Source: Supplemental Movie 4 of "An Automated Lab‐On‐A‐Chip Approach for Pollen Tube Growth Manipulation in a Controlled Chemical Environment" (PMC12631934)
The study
The authors germinate lily (Lilium longiflorum) pollen in a microfluidic chip and let single pollen tubes grow into a main channel (400 µm wide, 35 µm high), where laminar streams of growth medium with different calcium concentrations flow side by side. The boundary between streams can be moved by changing the relative flow rates.

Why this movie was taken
It is one of the manual experiments, in which an operator sets the pump by hand to place a stream boundary at the tube tip. Middle streams: 130 µM calcium (the optimal medium); side streams: 2.5 mM calcium. Total flow was kept constant, within 6-10 µL/min. Single-panel greyscale fluorescence: the tube is loaded with Calcium Green-1 AM (intracellular calcium indicator, used to see the tube); Fluo-3 in the medium reports free extracellular calcium and is used to see the side streams against the middle stream. The movie opens with a title card. Frames were taken every 3-5 s; playback is sped up 90 times; no clock is visible in the frames supplied. Scale bar 100 µm.

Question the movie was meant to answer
How does a growing pollen tube behave when its tip is exposed to a boundary between media of different calcium concentration?

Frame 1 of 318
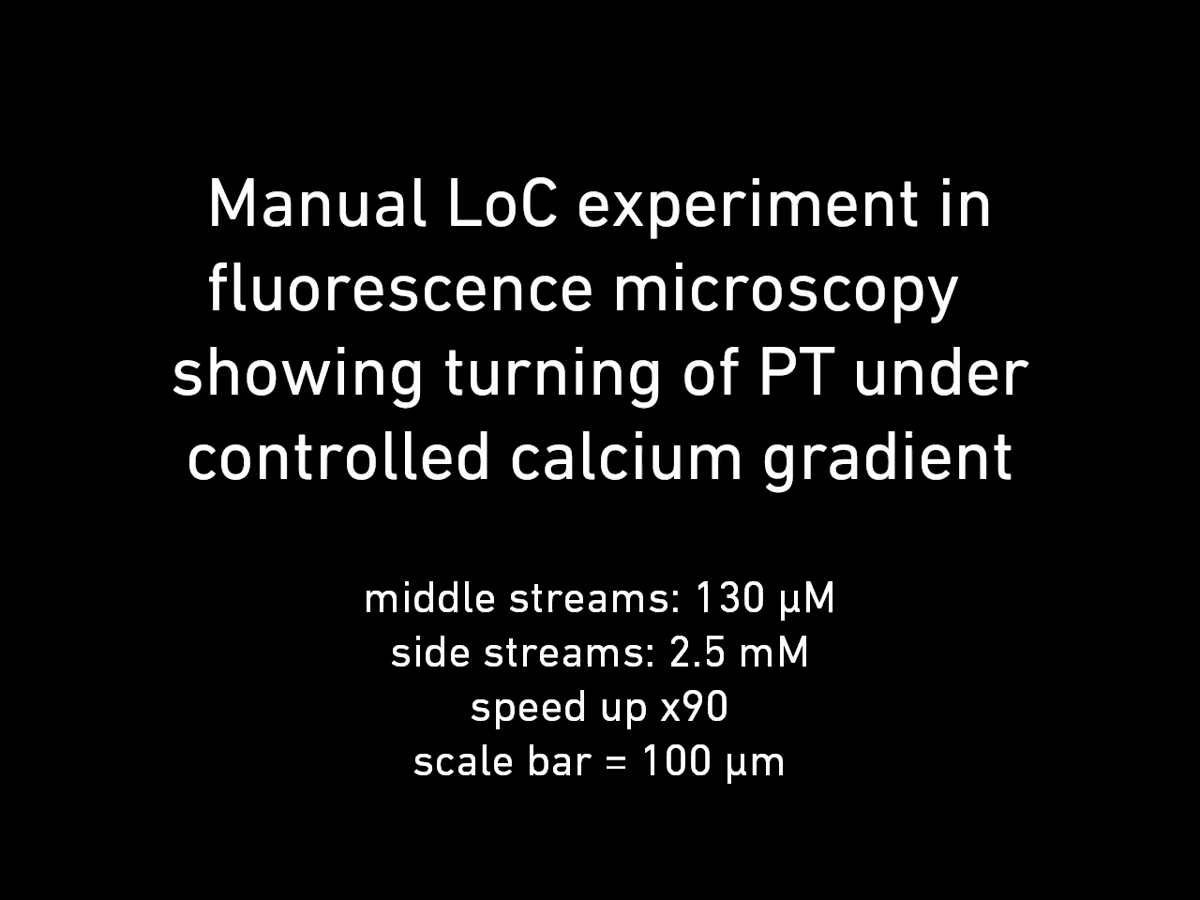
A lily pollen tube is a single cell that elongates only at its dome-shaped tip, where secretory vesicles, carried forward along actin, fuse and deliver pectin and new membrane. Turgor stretches this soft apical wall while the flanks behind are stiffer. In growing lily tubes studied elsewhere, calcium enters at the apex and maintains a steep cytosolic gradient that helps organise actin and exocytosis; outside the membrane, calcium also cross-links de-esterified pectin and stiffens the wall. External calcium can therefore act twice, as a signal through influx and as a mechanical brake, so a difference across the tip could bias where the wall yields and bend the tube.

The experiment tests this by placing the tip at the boundary between 130 µM calcium, optimal for growth, and side streams at 2.5 mM, about nineteen-fold higher. Fluo-3 will mark the calcium-rich medium and Calcium Green-1 the cell, although a single-wavelength dye also varies with loading and cell thickness, so brightness alone will not give calcium concentration.

No cell is visible yet: this frame is a title card confirming the concentrations. It announces turning, but the tube's starting growth, its direction relative to the boundary and its calcium state remain to be seen.

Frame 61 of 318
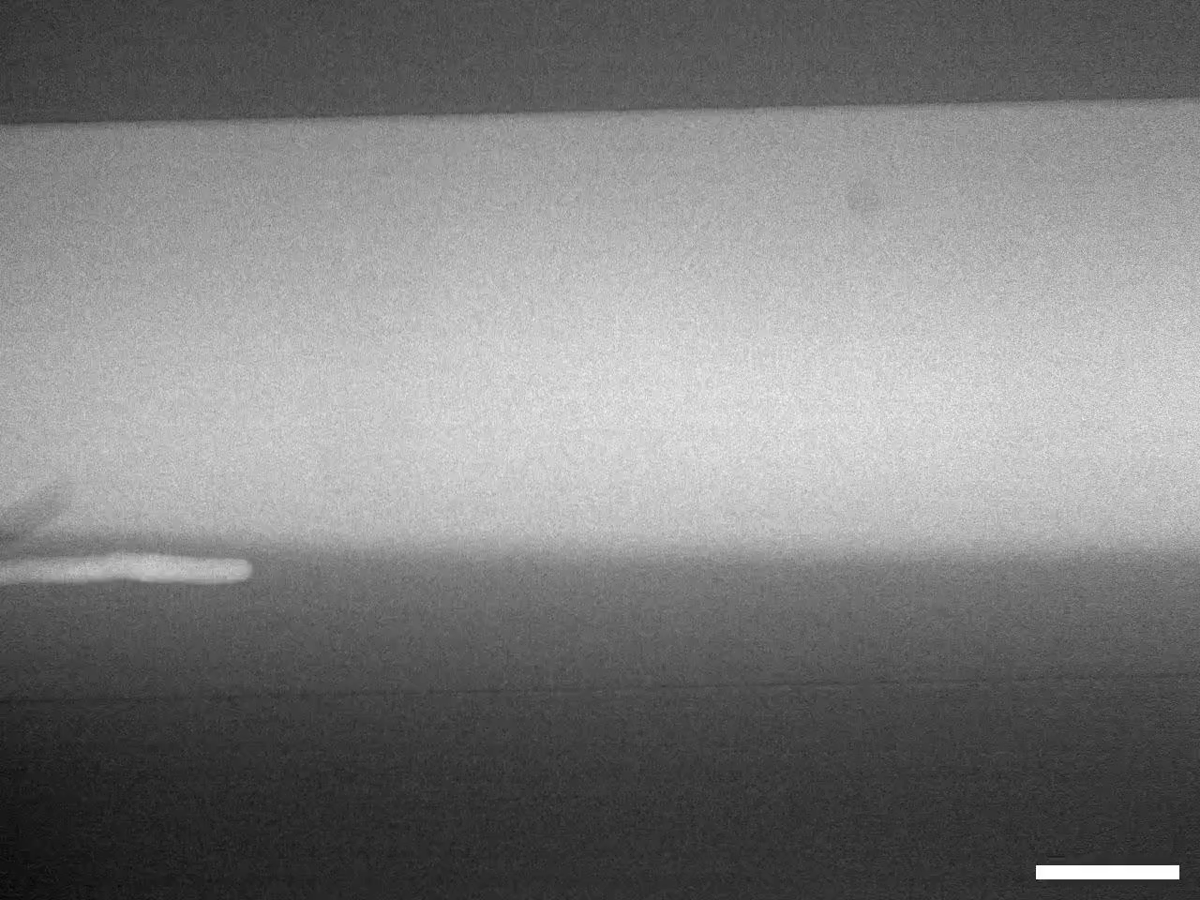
The pollen tube now lies lengthwise along the calcium boundary, with its rounded apex just inside the low-calcium medium and one flank facing the calcium-rich side. Fluo-3 shows the 2.5 mM stream filling about three-quarters of the channel. It fades into the 130 µM stream over a few tens of micrometres, because flow carries calcium downstream faster than diffusion can mix it sideways. The tube is about 16 µm wide, so one side of its tip probably meets more calcium than the other, although most of the apex still sits in near-optimal medium.

The shank is nearly straight and has no sharp bend toward or away from the boundary. Because the wall sets behind the apex, its slight waviness probably records small earlier changes in heading. Calcium Green-1 fills the cell without a clear apical peak, but at this resolution that does not rule one out. This is the first view of the cell, so its growth rate and any response cannot yet be judged.

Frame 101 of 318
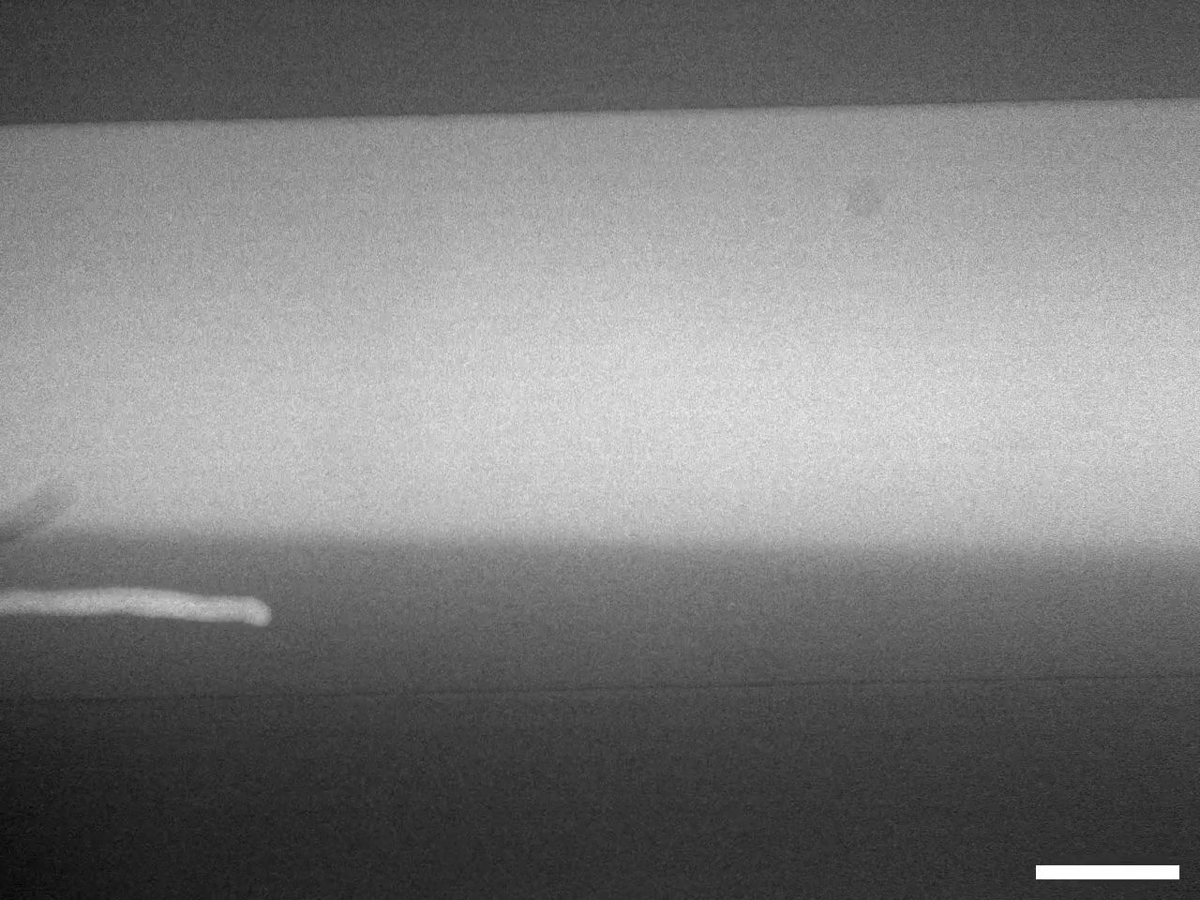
The pollen tube is still elongating and has begun to turn its growing tip away from the calcium-rich stream. The apex has advanced about 13 µm beyond an older bump in the shank that barely moved lengthwise, so the cell has added new wall rather than slid forward.

Two movements need separating. The whole visible shank shifted sideways about 22 µm in two main steps, while the Fluo-3 boundary stayed within several micrometres of its place; cross-flow probably pushed the flexible tube. The first step took the apex out of the gradient: after about 20-30 s, Fluo-3 shows no measurable calcium difference across the tip. The hook began roughly 0.5-1 min later, around the second step, and now bends the newest 15-20 µm into the 130 µM medium by about 14°.

In Arabidopsis pollen tubes, exocytosis shifts to the side toward which the tube will turn (PMC5698331). The growth centre here has therefore probably moved away from the formerly calcium-facing side, through redirected secretion or a stiffer wall there. The turn is at best a delayed response to calcium; the push from the flow and spontaneous wandering are not excluded. Calcium Green-1 shows no clear apical change.

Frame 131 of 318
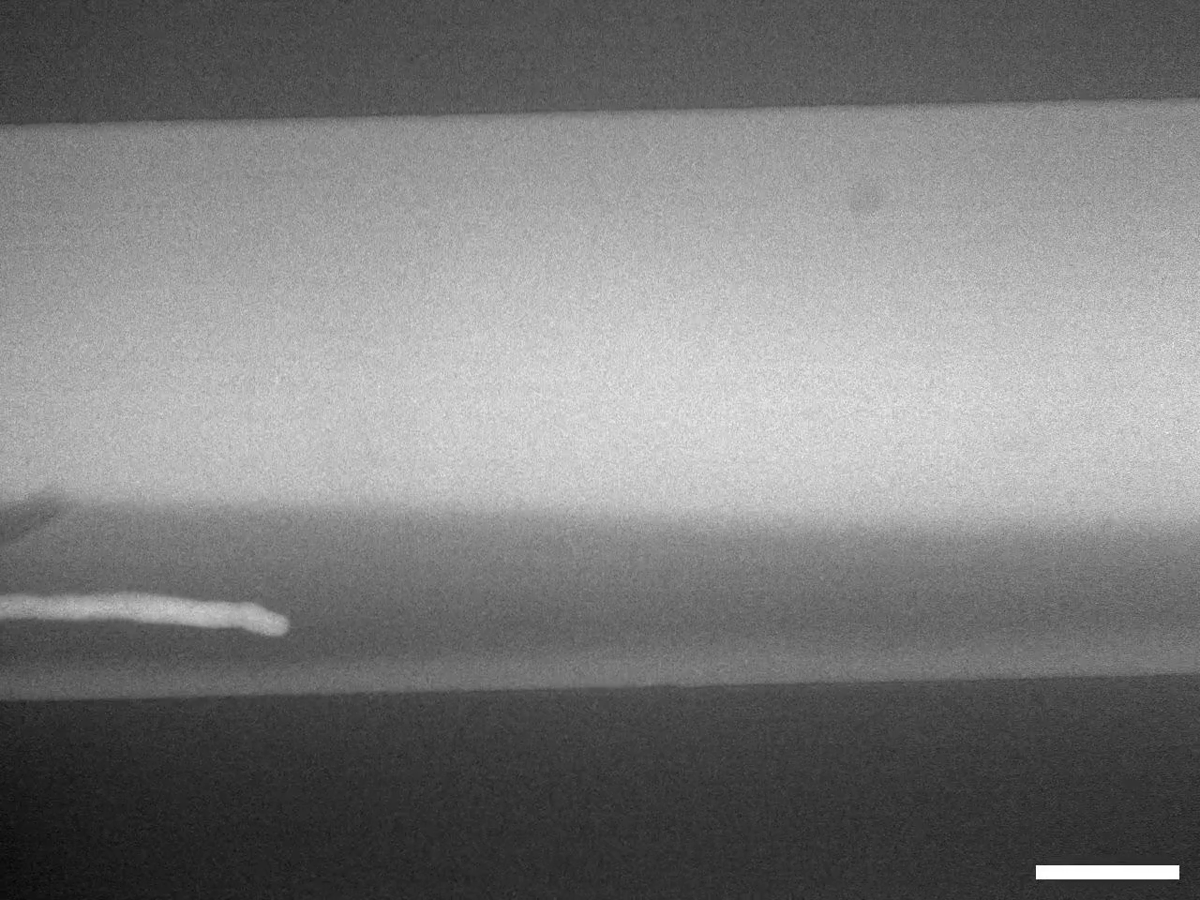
The pollen tube keeps growing in its new direction, so the hook has become part of its permanent wall. The apex advances about 13 µm in roughly 1.5-2.5 min (from the 3-5 s frame interval), at about 5-9 µm/min. The bend stays near its original place along the shank and is left behind the lengthening tip. The new segment is fairly straight, at roughly 19° to the older shank, so after reorienting the growth zone, the cell appears to deliver wall material fairly evenly around its new axis. For most of this time Fluo-3 shows no calcium difference across the tip, so the new heading persists without an external gradient. About 4 µm of the sideways movement is shared by the shank, mostly in one short step, and is probably flow displacement rather than steering.

Only at the end does Fluo-3 reveal a second calcium-rich stream along the opposite wall, as the original boundary retreats about 20 µm. The existing turn cannot be a response to this stream. The apex now points toward it but remains roughly 15-20 µm short, still in low-calcium medium. Calcium Green-1 shows no clear change at the tip, and any response to this new boundary remains to be seen.

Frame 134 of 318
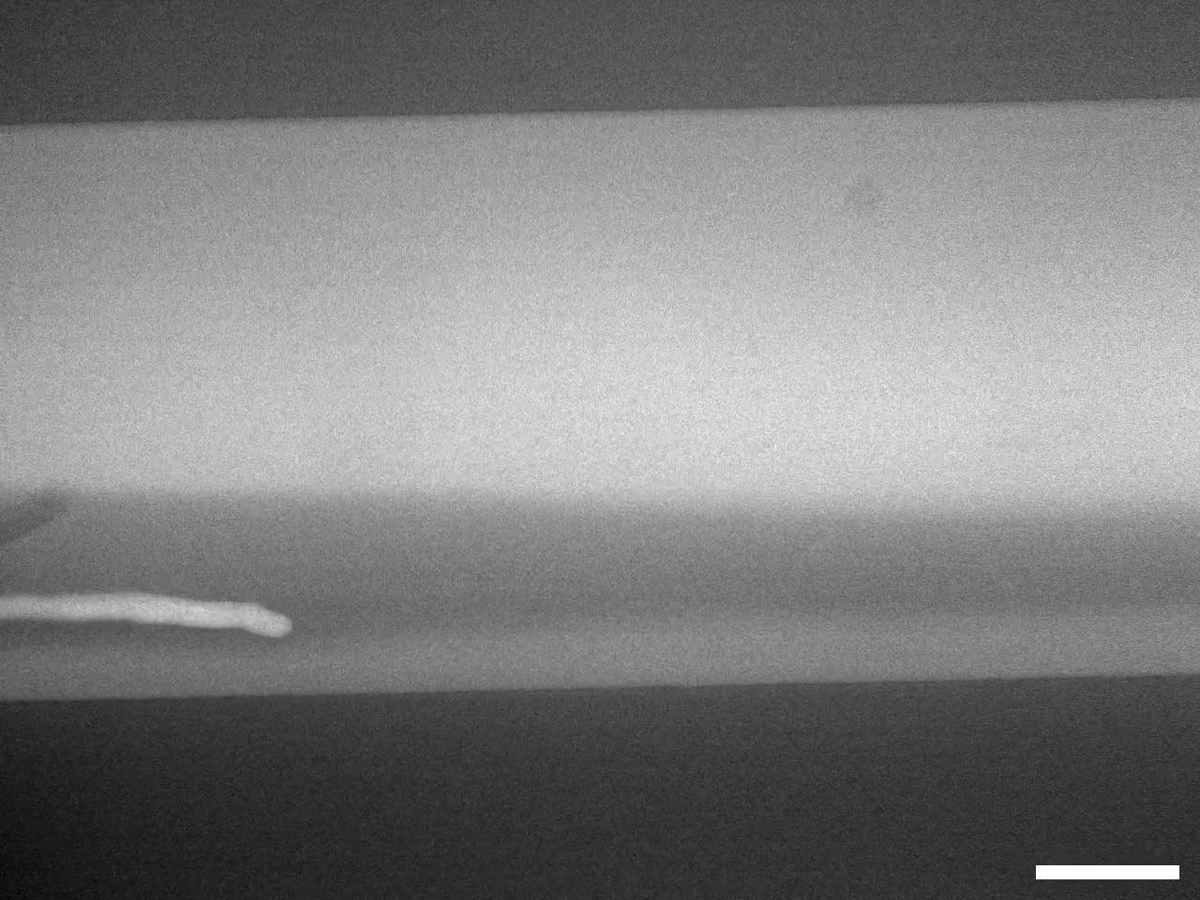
The pollen tube's apex is now meeting the second calcium-rich stream, so a calcium difference appears across a growth zone that had been in nearly even, low-calcium medium: the flank toward the nearby wall now faces more calcium. Over about 9-15 s, Fluo-3 shows that stream widening by roughly 15 µm until its diffuse edge reaches the tip, while the opposite boundary retreats about 10 µm. The operator's flow change drives this. Calcium diffuses across a tube's width in under a second, so the slower step should be the cell's own response.

The tip has advanced only about 1-2 µm, near the measurement limit, and its heading is unchanged. That is far less than one tube diameter, too little new wall to reveal a turn. Calcium Green-1 shows no clear apical change.

If the cell moves its growth centre away from raised calcium, the tip should bend back toward mid-channel, provided the difference lasts long enough to be recorded in new wall. Curving further into this stream would instead suggest that growth is favoured on the calcium-facing side.

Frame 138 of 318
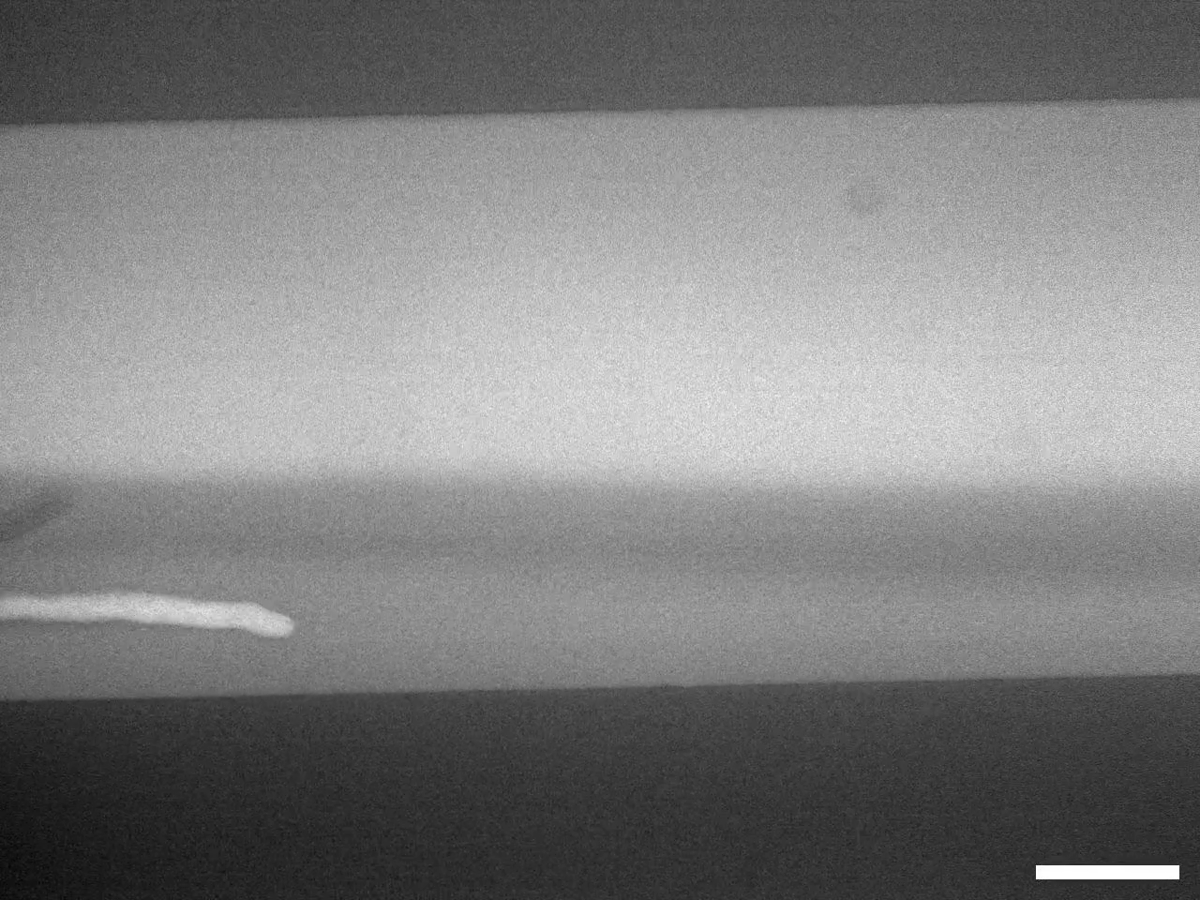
The pollen tube's apex has passed from the edge of the second calcium-rich stream into its interior, so both flanks now probably face similar, raised calcium. Fluo-3 shows the stream's edge crossing the tip and moving on roughly 35 µm beyond it in about 12-20 s, squeezing the low-calcium medium into a narrow band between the streams. The difference across the tip therefore lasted well under a minute, too briefly for a clean test of turning. The Fluo-3 signal is weaker here than in the opposite stream, probably in large part because illumination falls off toward this wall, so brightness does not give the dose.

The tip advances only about 2 µm and keeps its hooked heading; the shank does not shift. That fits continued slow elongation but is too little to detect slowing. Near-uniform calcium would no longer favour one flank; if it stiffens pectin all around the dome, elongation should slow without bending. The whole tube looks brighter as the Fluo-3 medium surrounds it, shank and apex alike, so this is not an apical Calcium Green-1 rise.

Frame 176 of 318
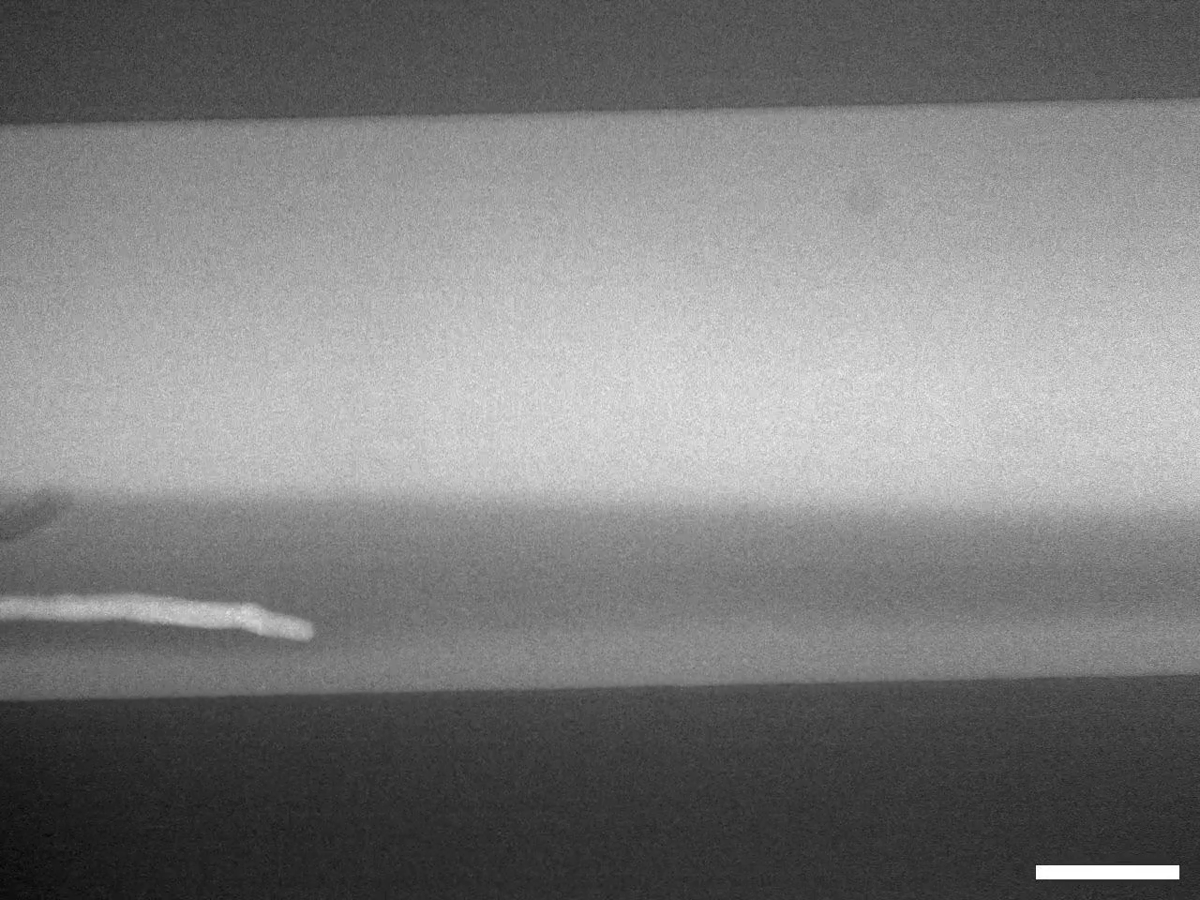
The pollen tube keeps elongating while bathed in the second calcium-rich stream, and at much the same rate after that stream withdraws. Fluo-3 shows the stream covering the tip for about 1-1.5 min, then retreating toward the nearby wall until its diffuse edge lies at the apex. The tip adds roughly 7 µm in each half of the interval, about 14 µm in all (around 4-7 µm/min). A brief, fairly uniform rise in calcium therefore did not visibly stop exocytosis or stiffen the apical wall enough to stall growth, though a modest slowing would be hard to detect.

The older bend stays in place. The wall laid down during immersion runs several degrees flatter than the hook, but the tip steepens again by a few degrees, toward the nearby wall, once the stream has withdrawn. Heading thus wanders by about 5° without an obvious match to the calcium difference. The new segment is also narrower than the shank, about 15 against 17 µm, probably because the reoriented growth dome is smaller.

The wall-facing flank now again meets more calcium, but the cell has added only 4-7 µm since the stream retreated, so this second test of steering is just beginning. Calcium Green-1 shows no lasting apical change.

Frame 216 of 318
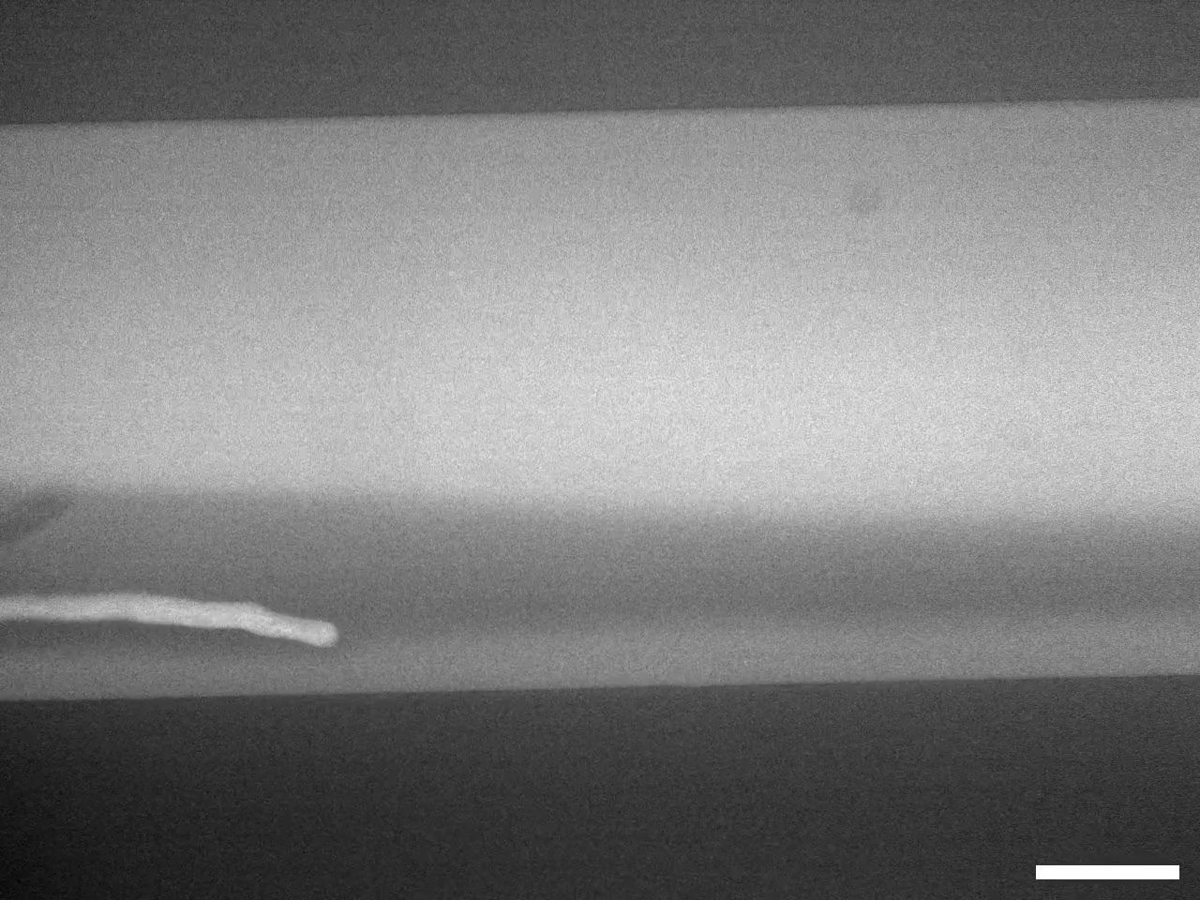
The pollen tube continues to grow steadily along the edge of the second calcium-rich stream, and its newest wall heads more nearly parallel to the channel. The apex advances about 16 µm in 2-3.3 min (roughly 5-8 µm/min), with no pause, while the older bend stays in place. Exocytosis and wall yielding therefore continue despite a calcium difference that Fluo-3 shows holding nearly still across the apex, about twice as far up the stream's profile on the wall-facing flank as on the other.

The cell has now added about one tube diameter of wall in this gradient. Its heading first stays about as steep as before, then flattens by several degrees, away from the nearer stream. That is the direction expected if the growth centre shifts from the calcium-facing side, whether by redirected secretion or by local stiffening of the wall. Spontaneous straightening could do the same, so this is a weak result.

The apex broadens from about 15 to 17 µm, so the earlier narrowing was temporary. Calcium Green-1 brightens by roughly a tenth over the newest 20 µm while the older shank stays steady. A thicker cell there probably accounts for much of this, so it cannot be read as a calcium rise, and no peak appears at the extreme tip.

